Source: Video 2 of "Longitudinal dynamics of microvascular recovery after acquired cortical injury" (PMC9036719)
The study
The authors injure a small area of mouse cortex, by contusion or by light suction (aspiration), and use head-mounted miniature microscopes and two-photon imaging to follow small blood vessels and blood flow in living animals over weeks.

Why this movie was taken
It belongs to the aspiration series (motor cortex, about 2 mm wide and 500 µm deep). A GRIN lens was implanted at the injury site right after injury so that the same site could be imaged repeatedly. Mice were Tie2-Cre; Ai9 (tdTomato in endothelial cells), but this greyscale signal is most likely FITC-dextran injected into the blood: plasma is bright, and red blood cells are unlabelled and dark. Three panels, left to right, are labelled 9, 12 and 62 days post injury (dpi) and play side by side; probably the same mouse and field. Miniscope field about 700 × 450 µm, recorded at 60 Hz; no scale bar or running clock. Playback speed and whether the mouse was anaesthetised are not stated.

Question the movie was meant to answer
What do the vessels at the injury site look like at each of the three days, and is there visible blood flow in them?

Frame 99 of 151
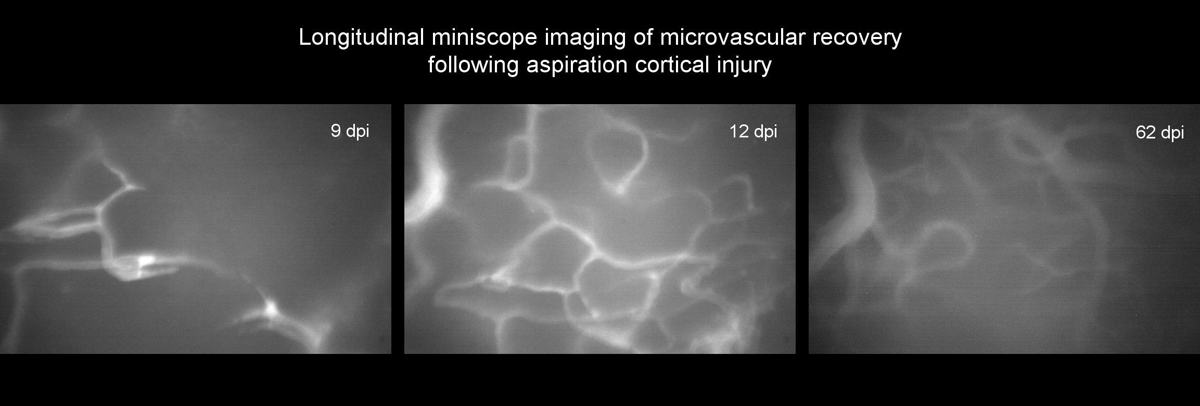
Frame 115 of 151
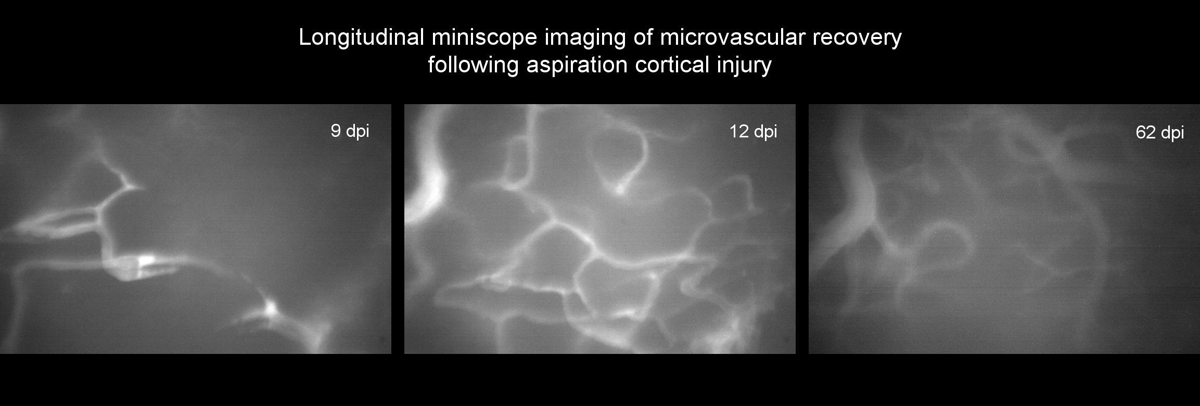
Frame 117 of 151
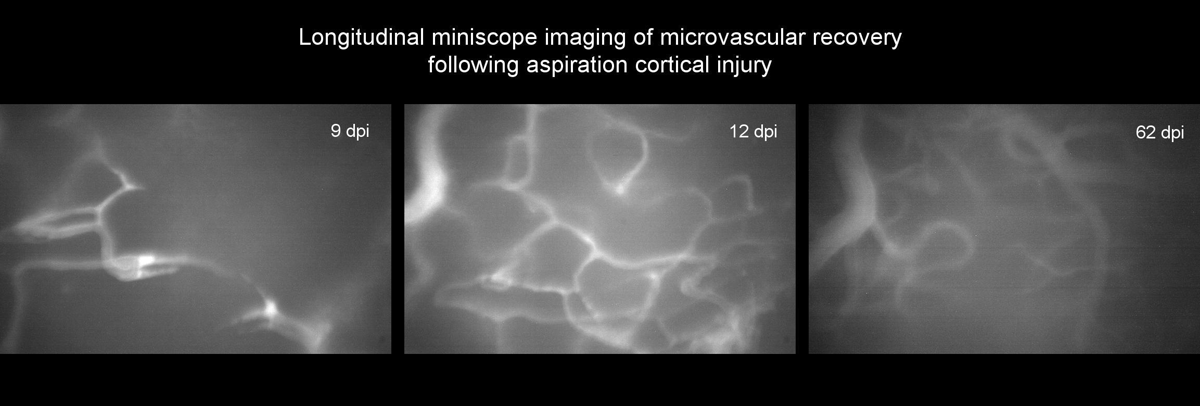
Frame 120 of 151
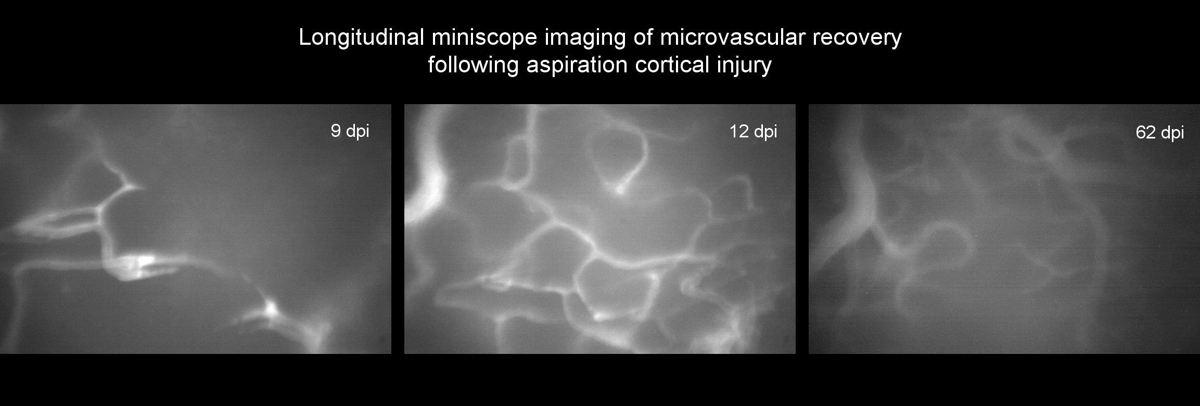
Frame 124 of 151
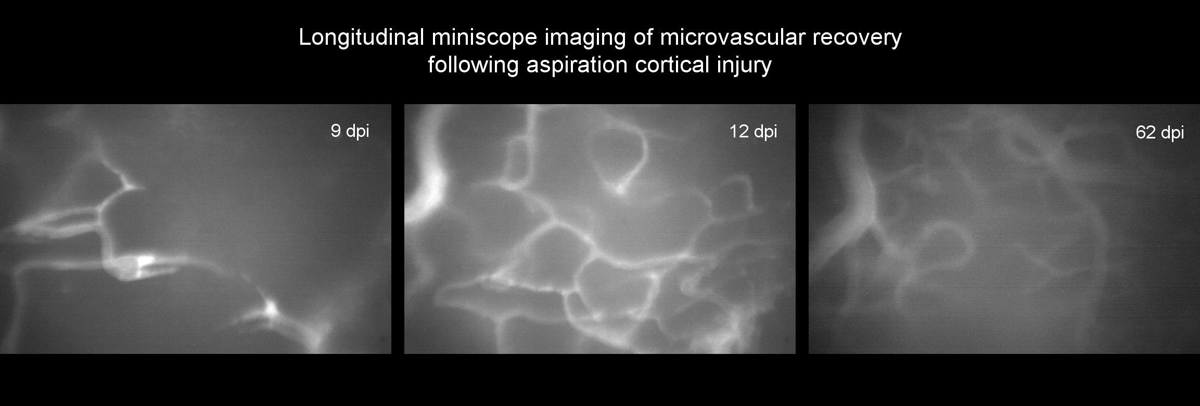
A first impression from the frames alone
One segment stalls, runs backward and recovers while its neighbours keep flowing. Notes 9-15 follow one group of red cells. It slows to a creep as smooth plasma fills the vessel behind it, then moves back about 60 µm from near the fork, halts short of the three-way junction and returns to the fork. The wall keeps its course and the crosswise branch keeps delivering plasma, so this is a local event. It is established that segments joining two points of similar pressure stall and reverse easily. My inference is that a young post-injury mesh contains a bistable link whose direction is not yet fixed, and such a link could be a candidate for pruning. The fork was darkest with red cells during the reversal, so cell crowding may be the trigger, but no pressure was measured.

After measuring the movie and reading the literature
A regrown brain capillary briefly runs backwards
In one mouse's healing brain surface 12 days after injury, blood in one short connecting capillary slowed, ran backwards for most of its length, nearly stopped and went forward again, while the three neighbouring vessels that could be read kept their direction.

What cannot be tested comes first: this is one link in one mouse, no pressure was measured, the other movies rarely resolve cells, and the fate of the link cannot be followed with certainty. The cause is therefore inferred.

What is seen is clear. Twelve days after light suction injury a looping capillary mesh fills the field. One link on the lower side of the upper-left polygon, about 129 µm long, joins a three-way junction to a small fork. For 36 frames red cells stream towards the fork at 14-24 µm per frame. At frames 91-98 they slow to 5-8 µm per frame and plasma fills the vessel behind them. The tail slips back about 17 µm at frames 99-102. From frame 114 an edge of cells retreats from 33 to about 123 µm from the fork by frame 122, nearly stops until 128, and goes forward again. Because the edge is lost before frame 114, it is not certain that the same cells returned. Motion, repeated frames and aliasing do not explain it.

Three of three readable neighbours, of five measured, kept their direction, but all slowed somewhat and one by about half. So the reversal is local while the slowing may not be.

The best account is ordinary: a redundant link between paths at nearly equal pressure, tipped by red cells and plasma redistributing at its ends. Link velocity covaries with plasma boluses at another junction (r = 0.43, 0 of 121 shifts as high), but that site was chosen afterwards and 6 of 10 bolus frames had no reversal. Crowding at the fork did not start the slowing, as the fork was bright at frames 88-99. Yet the six darkest fork frames all fall in the main reversal or halt, so crowding may contribute to that reversal or result from it. Bistability is not shown.

Pruning is untested. Fig. 3A traces a link here at 18 dpi; its identity is ambiguous at 21-24 dpi, and much of the mesh has gone by 27-30 dpi.

In the parts I read, the paper does not mention reversal, and its method discards minority-sign slopes as noise. The nearest paper opened found bidirectional flow in 14 of 20 zebrafish brain segments before pruning. What remains new is a single example in regrown vessels of injured adult mouse cortex.

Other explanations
1. Crowding at the fork drives the main reversal: evidence both ways as above; about 20% as main driver, unlikely as cause of the earlier slowing.
2. Network-wide fall or respiratory swing in perfusion: all 3 readable neighbours slowed (by about 14-48%), and frame-to-frame activity fell in several vessels (upper-right 6.2 to 3.8, right side 5.5 to 4.5, branch below 3.7 to 2.7) while it rose or held in the diagonal and left tail. Against: none of the three reversed. A contributing role is open; about 12% as main cause. A weak 16.7-frame component had no convincing autocorrelation peak.
3. Leukocyte or constriction: no fixed dark body or width change inside the link; outside it is not excluded. A plug alone stalls flow but does not reverse it. About 8%.
4. Motion, repeated frames or aliasing: excluded by; under 2%.
5. Pruning candidate: not testable with one link. Fig. 3A traces a link in this place at 18 dpi; identity is ambiguous at 21-24 dpi and much of the mesh is gone by 27-30 dpi. This neither shows selective loss nor excludes later loss.
(Percentages overlap; drivers can combine.)

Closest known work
Nearest opened: PMC3419171, zebrafish midbrain; loop segments had low, variable and often bi-directional flow before pruning (14 of 20), with kymographs. Same: bidirectional flow in a loop-forming link of an immature brain mesh. What is left as new: one example in a regrown vessel of injured adult mouse cortex, with no fate link shown.
PMC6750893 (opened): mouse cortex; red-cell distribution makes velocities at capillary bifurcations fluctuate. Same mechanism class; time-averaged, no reversal in the passages read.
PMC9270315 (abstract opening only): models in which a redundant vessel between two branches promotes self-sustained oscillation. Same motif; not opened, so whether it predicts reversal is unchecked.
PMC13681361 (opening only): review of capillary stalling after brain trauma; stalls, not reversal.

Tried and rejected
First took the segment to be in the lower polygon; its vessels show fast one-way boluses. Rhythm: weak 16-17 frame component, no convincing autocorrelation peak; not claimed. Heartbeat clock: the 4.58-frame peak in MOESM4 is also in its background. Upper-right vessel and upper-left limb reach or approach the lag limit and were dropped, so they are not evidence that flow there continued. Isolated values of about +31 µm/frame at frames 71-72 and 86 look like aliasing and are not counted. Frames 137-139 are below the null and not counted.

